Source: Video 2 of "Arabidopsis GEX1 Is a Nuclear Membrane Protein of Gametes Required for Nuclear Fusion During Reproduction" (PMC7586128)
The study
The authors examine the role of GEX1, a membrane protein related to yeast Kar5, in Arabidopsis thaliana reproduction, using mutants, electron microscopy and live imaging. In the ovule, the female gametophyte develops to contain an egg cell, a central cell with two polar nuclei, two synergid cells and three antipodal cells.

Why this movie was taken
To follow tagged GEX1 around the period when the two polar nuclei meet. Ovules were dissected from stage 12 flowers of wild-type plants carrying two markers and filmed in culture medium. Left, green: GFP-GEX1 driven by the GEX1 promoter. Right, magenta: histone H2B-tdTomato driven by the RPS5A promoter, marking nuclei. Two independent ovules, #1 and #2, are shown one after the other, so the clock should restart. Disk-scan confocal, 21 z-planes 1 µm apart, every 5 min; whether frames are projections is not stated. Printed time is h:min from contact of the polar nuclei. Scale bar 25 µm.

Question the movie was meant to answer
Where and when, if at all, does GFP-GEX1 signal appear in the female gametophyte, and does it change over time?

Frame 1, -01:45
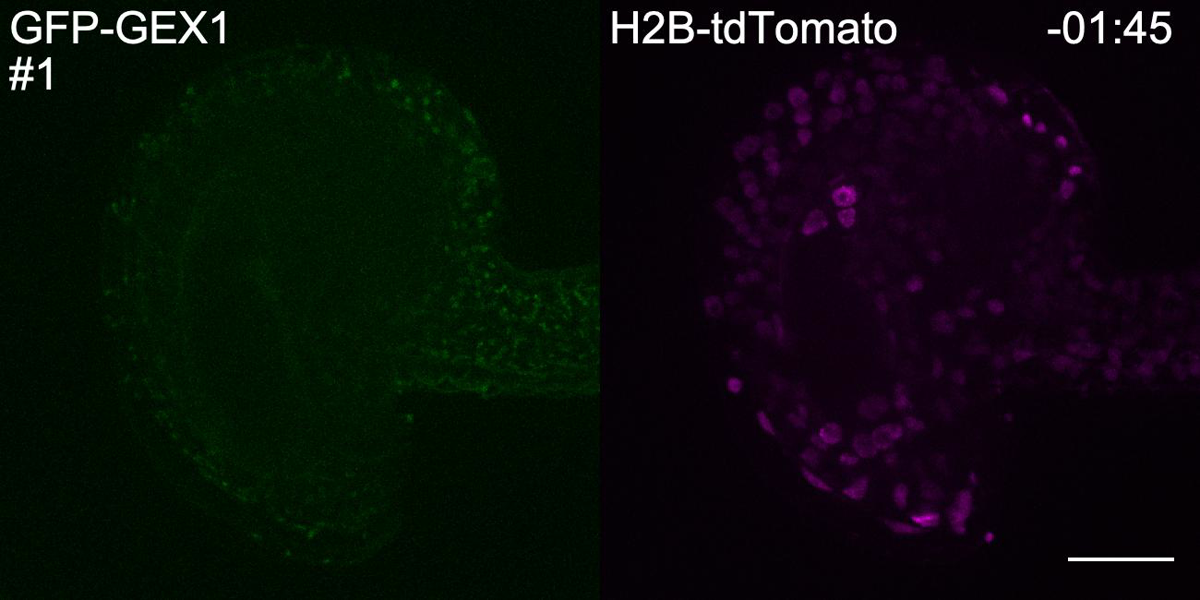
This is an Arabidopsis ovule, in which integument layers and the funiculus, the stalk joining it to the placenta, surround and support a female gametophyte. The gametophyte descends from one haploid spore through three rounds of nuclear division, and after cellularization the central cell inherits two polar nuclei, one from each end. In Arabidopsis these nuclei migrate together and fuse before fertilization. In yeast, the GEX1 relative Kar5 acts at the nuclear envelope during nuclear fusion, so the experiment asks whether GEX1 appears in these cells around the time the nuclei meet.

At 1 h 45 min before contact, the gametophyte appears to have its nuclei sorted to opposite ends. H2B-tdTomato marks a small group at the chalazal end, including a larger nucleus with a dark centre, probably its nucleolus, and rounded nuclei toward the micropyle. The nucleus-free space between them is probably the large vacuole. The chalazal group probably contains a polar nucleus with antipodal nuclei, but the histone marker cannot assign identities in one frame.

GFP-GEX1 shows no distinct nuclear rim in the gametophyte. The specks in the outer integument and funiculus are more likely plastid autofluorescence than GEX1, so any GEX1 present is below clear detection.

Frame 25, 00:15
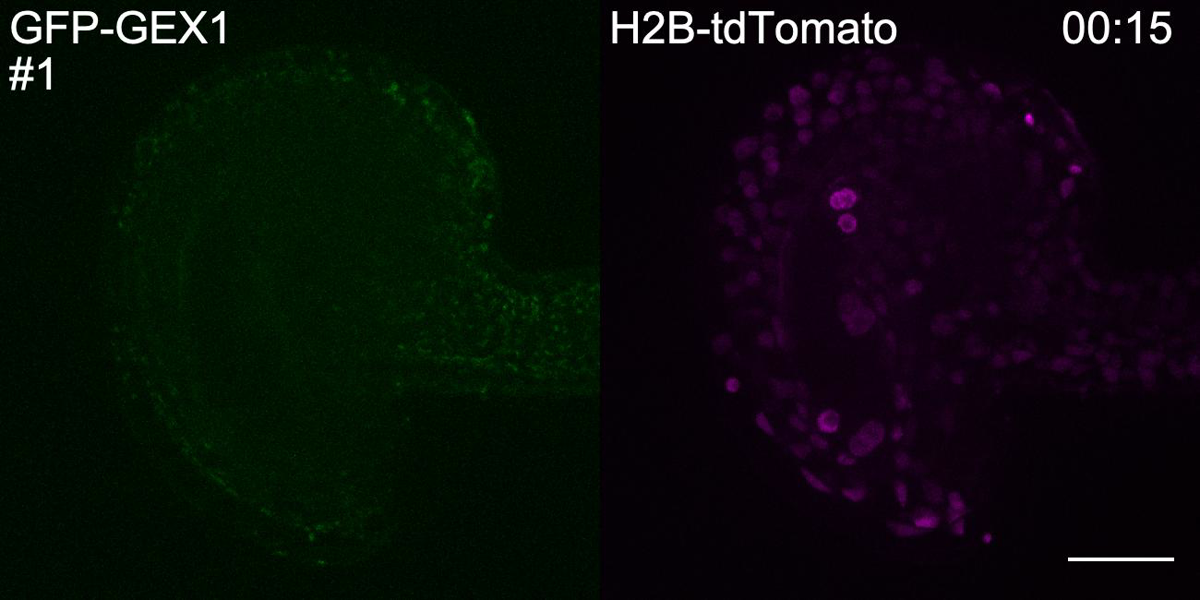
The central cell is bringing its two polar nuclei together. The chalazal one, the fainter, irregular nucleus beside the bright antipodal nuclei, barely moves at first, then speeds up to roughly 10 µm per 20 min just before contact, covering about 24 µm in all. The micropylar one only creeps inward until about 35 min before contact, then moves some 10 µm. They meet along the funicular side of the vacuole region, suggesting transport through a cytoplasmic strand or the cortical cytoplasm. Disrupting actin filaments disturbs nuclear migration in developing female gametophytes [PMC10609895], so actin is the likely driver, but neither force nor filaments are visible here.

This movement settles identities: the bright nuclei left at the chalazal end, including the dark-centred one, are probably the antipodals, and those left at the micropyle are probably egg and synergid nuclei.

At 00:15 the polar nuclei form one abutting mass, but H2B-tdTomato marks chromatin, so it cannot show whether their envelopes have fused. GFP-GEX1 still forms no clear rim around them, so contact occurs without detectable GEX1 accumulation.

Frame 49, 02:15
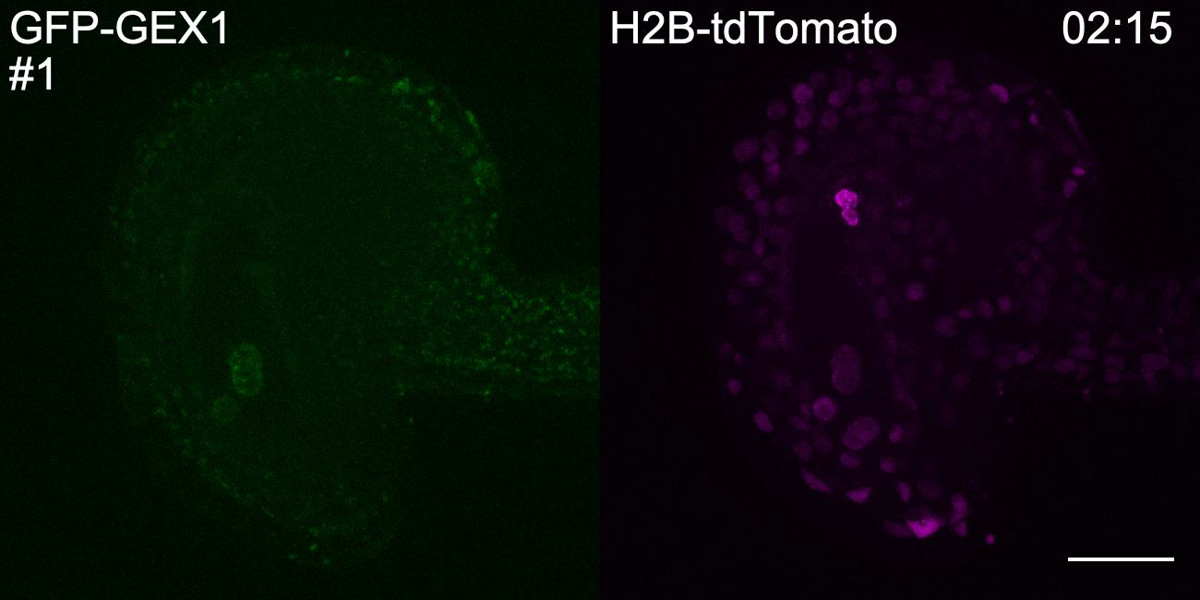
The central cell accumulates detectable GFP-GEX1 after its polar nuclei have touched. Faint specks appear at the paired nuclei from about 00:35-00:45, a rim is clear by 01:35 and it keeps strengthening to 02:15, as expected for a membrane protein loading into the nuclear envelope. New synthesis is likely, though GFP maturation and detection limits mean GEX1 could have arrived earlier. This timing leaves GEX1 in place for envelope fusion, but does not test that role.

The egg, probably the owner of the single round nucleus nearest the central cell, switches on GEX1 at nearly the same time. A faint disc of signal coincides with its nucleus from about 00:40 and is distinct by 01:00; it then brightens more slowly than the polar pair and is about half as bright by 02:15. The probable synergids and the antipodals show no such rise, although the antipodals carry more H2B-tdTomato, so marker crossover does not explain the egg signal.

The polar nuclei stay together and move about 12 µm toward the egg apparatus, mostly after 01:35. Their joint chromatin looks round at 01:35, but from 01:50 to 02:05 GEX1 outlines two overlapping rims. The rounding was therefore overlap in depth: both nuclei carry GEX1 and are still separate compartments.

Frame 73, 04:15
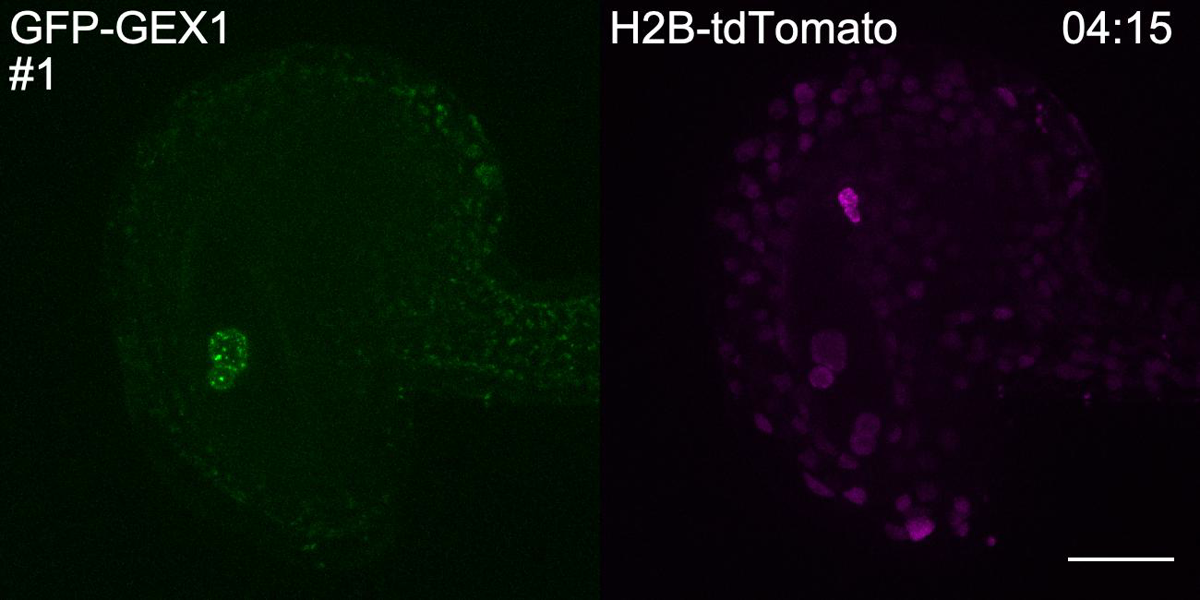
The central cell keeps loading GEX1 and redistributes it: the faint rim of 02:15 gains bright puncta by 02:35, and these grow stronger and more numerous until about 04:00, when signal on the nucleus is roughly double its 02:15 level. Funicular specks stay steady, so this is real accumulation. GEX1 is probably clustering in patches of the nuclear envelope, although tag-driven aggregation is possible.

The egg nucleus brightens steadily throughout, about fourfold, with its first bright punctum at about 03:30 and several by 04:15. It also moves about 7 µm toward the central cell until the two nuclei nearly touch in outline from about 03:20. Mature Arabidopsis egg cells hold their nucleus at the chalazal end, so this is probably egg polarization, and it supports the identity. The synergids remain negative.

The polar nuclei now share one compact outline, consistent with fusion but not proof. At 02:20 two GEX1 rims still overlap within it, and around 04:00 a line of puncta crosses its interior, which could be a remaining partition or a fold of the envelope. GEX1 in the egg shows that it is not confined to polar fusion. In other work GEX1-deficient gametes also fail in sperm nuclear fusion [PMC10609895], so the egg may be preparing for that.

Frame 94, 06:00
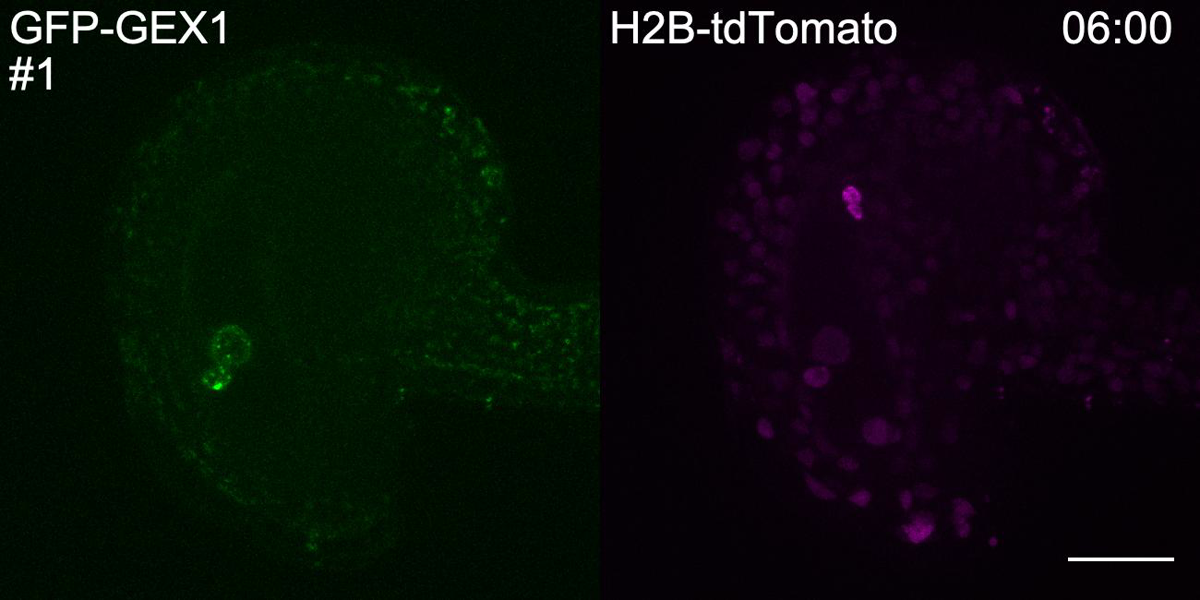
The central cell appears to be past its GEX1 peak. The puncta on its nucleus thin out from about 04:25, and by 05:00 a fainter, more even rim remains, with a few spots to 06:00. The neighbouring egg nucleus, by contrast, goes on brightening to about 05:00 and keeps bright puncta, with one especially strong at its micropylar side. H2B-tdTomato also dims by about a quarter in the central nucleus, so depth or bleaching could account for much of the drop in overall signal. The puncta fade more steeply than that, so GEX1 is probably dispersing within the central-cell envelope, perhaps with some turnover.

A line of puncta still crosses the central-cell nucleus at about 04:35-04:40. It then settles into a single round outline, about 9-10 µm across and without an inner line, that persists through 06:00, strengthening the case for completed polar fusion. The synergids supply the caution: their two nuclei slide over each other from about 04:50 and by 05:10 look like one, probably by overlapping in depth rather than fusing. They and the antipodals remain without clear GEX1. The egg and central nuclei stay closely apposed but distinct, as expected for nuclei in separate cells.

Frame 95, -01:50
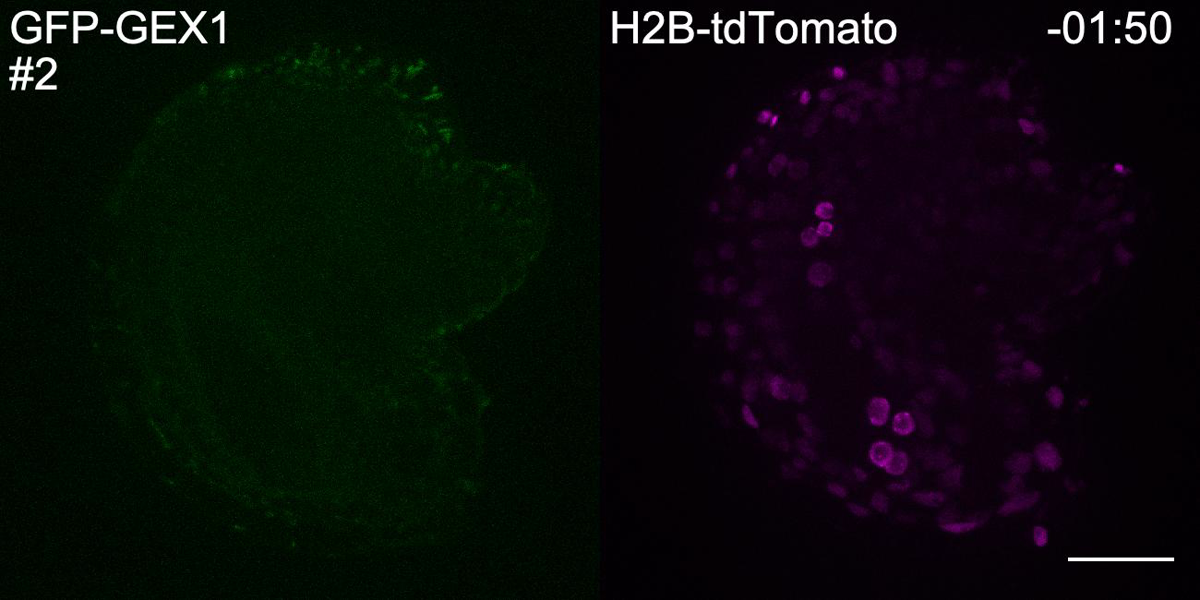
The second ovule is a separate individual back at the pre-contact stage, so the loss of GEX1 from the gametophyte relative to 06:00 is a change of ovule, not protein turnover. Its gametophyte shows the full eight-nucleus, four-plus-four layout more clearly than the first. Three small, bright nuclei at the chalazal end are probably the antipodals, and the larger, fainter one beside them, already set toward the micropyle, is probably the chalazal polar nucleus. Its dimmer H2B-tdTomato may reflect chromatin spread through a larger nucleus, though depth could contribute.

Four nuclei sit at the micropylar end, about 35 µm away across the probable vacuole. The two closest to the micropyle are probably the synergids, leaving the egg and the other polar nucleus as the inner two; migration should reveal which is which.

None carries a clear GFP-GEX1 rim. This independently repeats the first ovule's starting state: GEX1 is below detection nearly two hours before polar contact.

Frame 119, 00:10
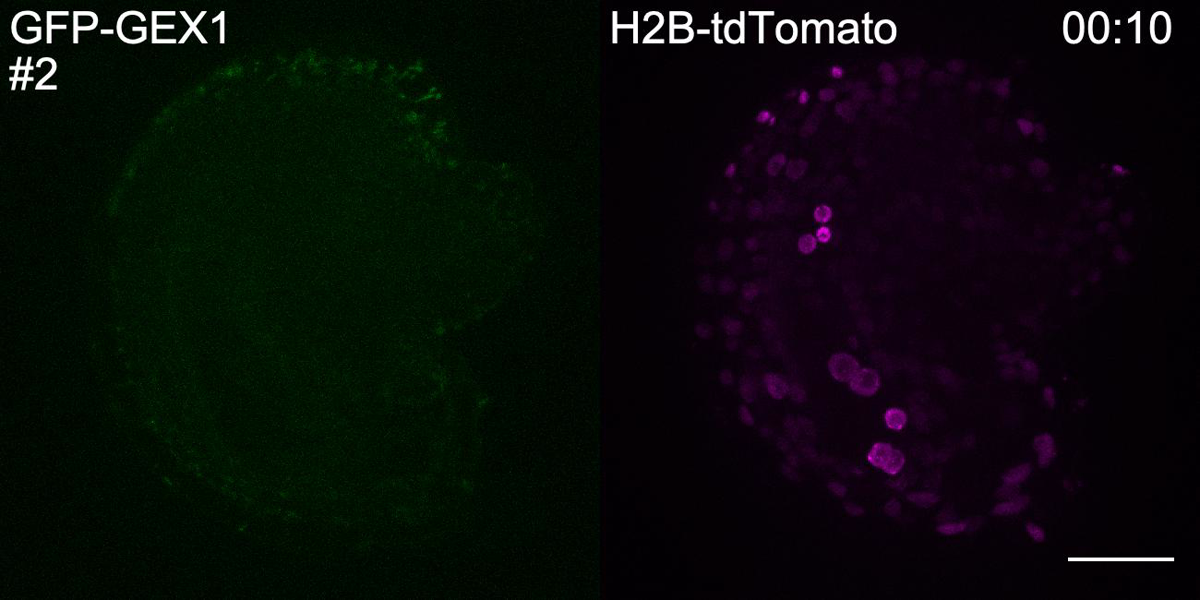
The second central cell repeats polar nuclear migration, and both nuclei take part on different schedules. The micropylar nucleus leaves the egg apparatus early, travelling about 7 to 8 µm mostly by 50 min before contact, then nearly waits. The chalazal one creeps along the side away from the funiculus, then covers about 10 µm between -00:30 and -00:10, and abuts its partner by 00:10. The late chalazal rush recurs in both ovules, but the early micropylar departure and the route differ, so the funicular-side path I noted in #1 is not a fixed track. Probably cytoskeletal transport through cytoplasm around the vacuole carries them.

Migration identifies the stationary inner nucleus as the probable egg. The micropylar polar nucleus now resembles its larger, dimmer partner while the egg nucleus stays bright, consistent with enlargement and diluted chromatin, although depth may contribute.

GFP-GEX1 still forms no clear rim, so both ovules achieve contact without detectable GEX1. The two-lobed chromatin outline shows apposition, not fusion.

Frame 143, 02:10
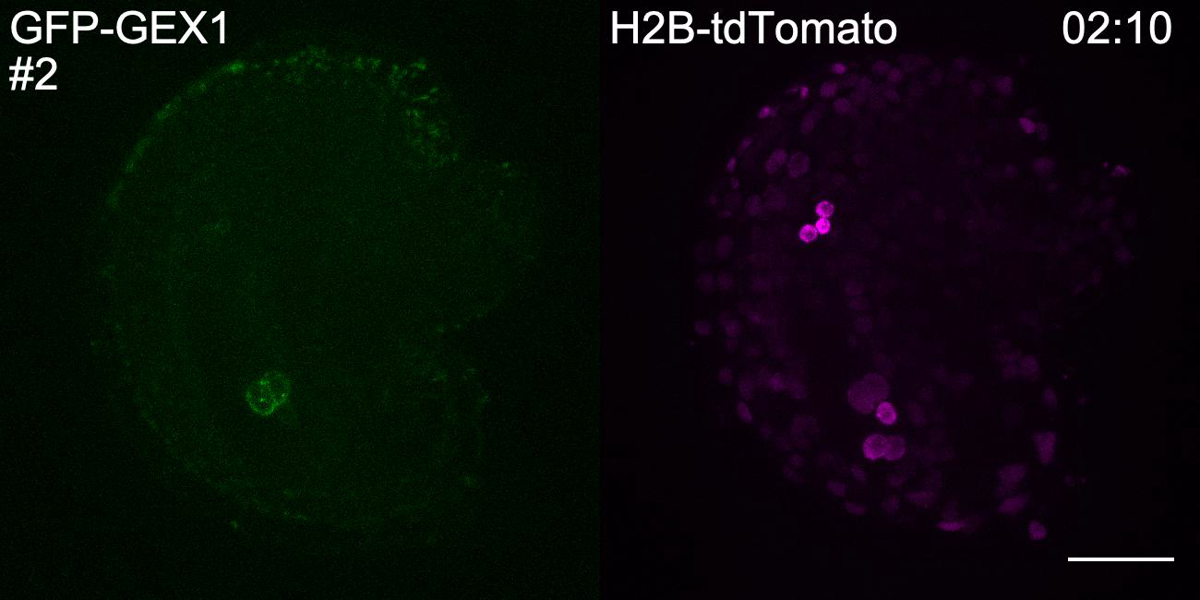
The second central cell reproduces the key timing: detectable GFP-GEX1 follows polar contact. It emerges as a haze over the pair at about 00:35-00:45, resolves into rims on both nuclei by about 01:05, gains puncta from about 01:30 and is bright by 02:10. Both nuclei therefore carry GEX1, probably in their envelopes, while still distinguishable.

Those lobes also show why chromatin outlines mislead. The pair looks almost round at 01:30 but separates into two again at 01:50, so the rounding was probably overlap in depth. The compact 02:10 outline therefore cannot establish fusion, but GEX1 is in place beforehand, as a role in envelope fusion would require.

The pair moves about 6 µm toward the egg nucleus until their outlines touch, repeating the first ovule's post-contact shift. Its H2B-tdTomato dims while the antipodals stay bright, perhaps through chromatin dilution or greater depth. The egg shows only a trace of GEX1, from about 02:05, later than in the first ovule, and the synergids show none clearly. Unlike the first ovule, two of the three antipodals gain a weak, diffuse signal in the GFP channel from about 01:00, without a rim. It could be low-level GEX1 or autofluorescence; the third antipodal, also rich in H2B-tdTomato, lacks it, which argues against marker crossover.

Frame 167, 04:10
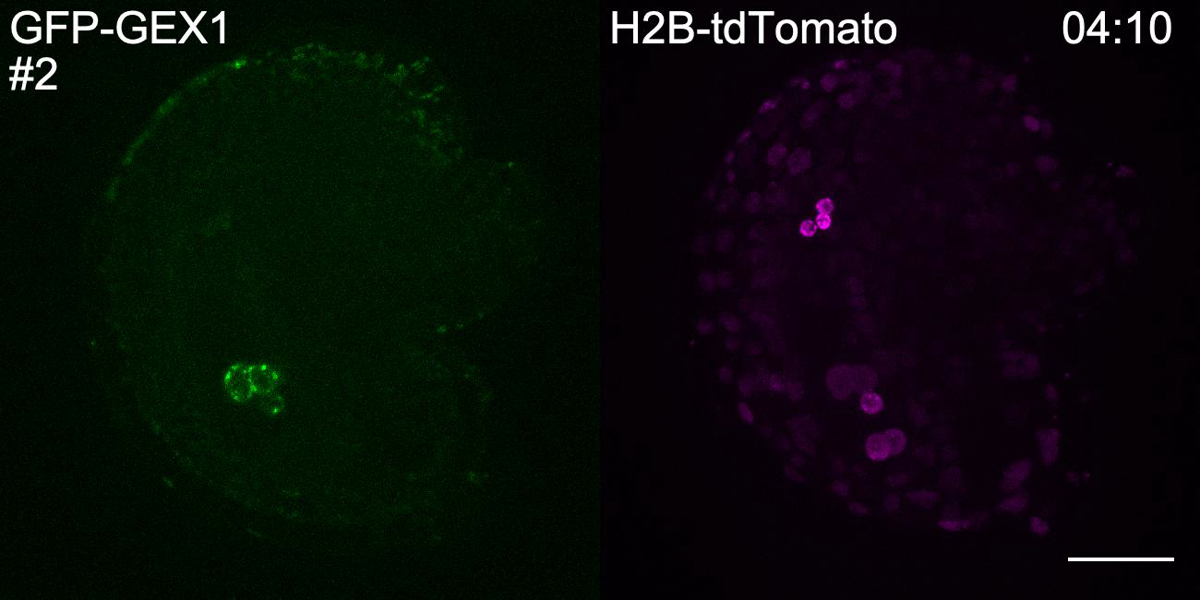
The second central cell keeps loading GEX1 into its paired polar nuclei, while the nuclei themselves stay recognisably two. Puncta brighten and multiply on both rims from 02:30. At 04:10 GEX1 still outlines two adjoining compartments, with strong spots near their junction, and H2B-tdTomato is still two-lobed. Fusion therefore looks incomplete four hours after contact, and the compact 02:10 outline was probably overlap. A narrow envelope bridge would go unseen at this resolution, so fusion could have begun. GEX1 at the junction, brightest as a band between about 03:20 and 03:40, would suit a fusion role, but two envelopes overlap there and puncta also lie away from it.

The egg brightens after the polar pair: its nucleus stands out as a faint disc by 02:25, has a rim by about 02:50 that strengthens by 03:30, and carries puncta at 04:10. It moves about 4 µm toward the chalazal end, mostly after 03:10, staying close to the polar pair and away from the synergids, consistent with egg polarization. The synergid nuclei shift around each other and still lack clear GEX1. Two antipodals keep their weak, diffuse, rimless signal.

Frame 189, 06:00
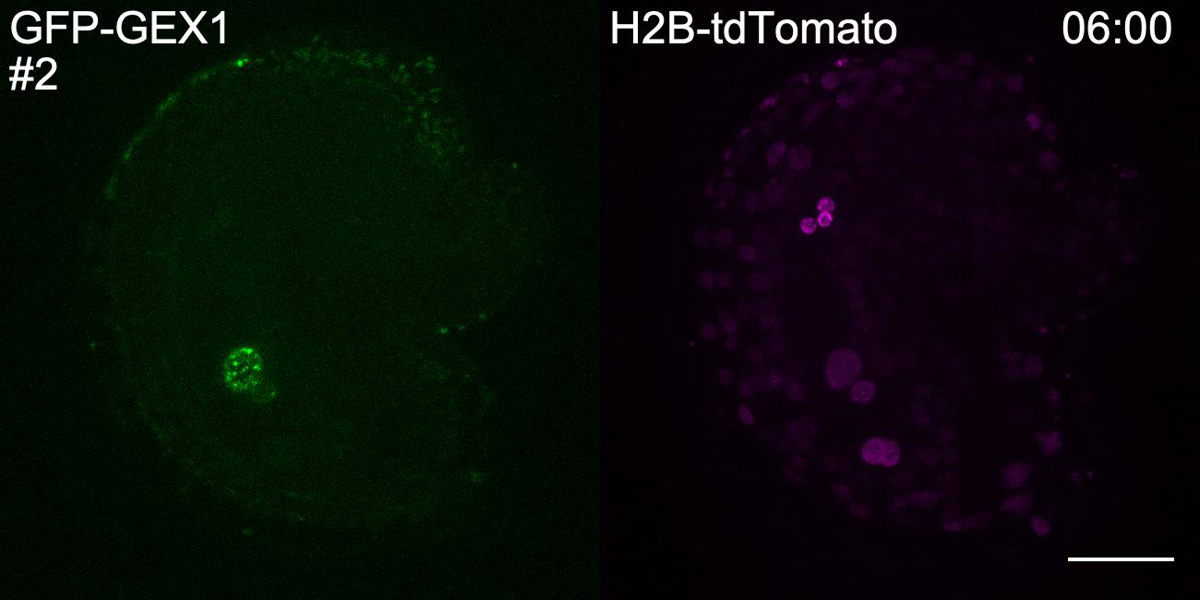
The second central cell appears to complete, or nearly complete, polar nuclear fusion during this interval. Two lobes are still distinguishable at 04:45, become one oblong mass by 05:05 and stay compact from 05:25 to 06:00. The final nucleus is about 9-10 µm across, close to what two roughly 7.5 µm nuclei would give if their volumes merged, although overlap in depth could still mimic this.

GEX1 puncta now dot the whole face of this nucleus with no clear partition, so clusters persist in its envelope after the apparent merger. The egg nucleus loses most of its bright puncta by about 04:45, keeping a faint rim and an occasional spot. Its H2B-tdTomato falls by nearly half over the same half hour, more than its GEX1 does, while the synergid nuclei stay bright. Movement of the egg nucleus out of the best-imaged depth would explain both, so this is not evidence that the egg loses GEX1. The central-cell puncta do persist here where those of the first ovule faded, but this pair has only just become compact.

Egg and central nuclei shift together about 3.5 µm away from the synergids. The synergids still show no GEX1 rim, and two antipodals keep only a weak, rimless signal.

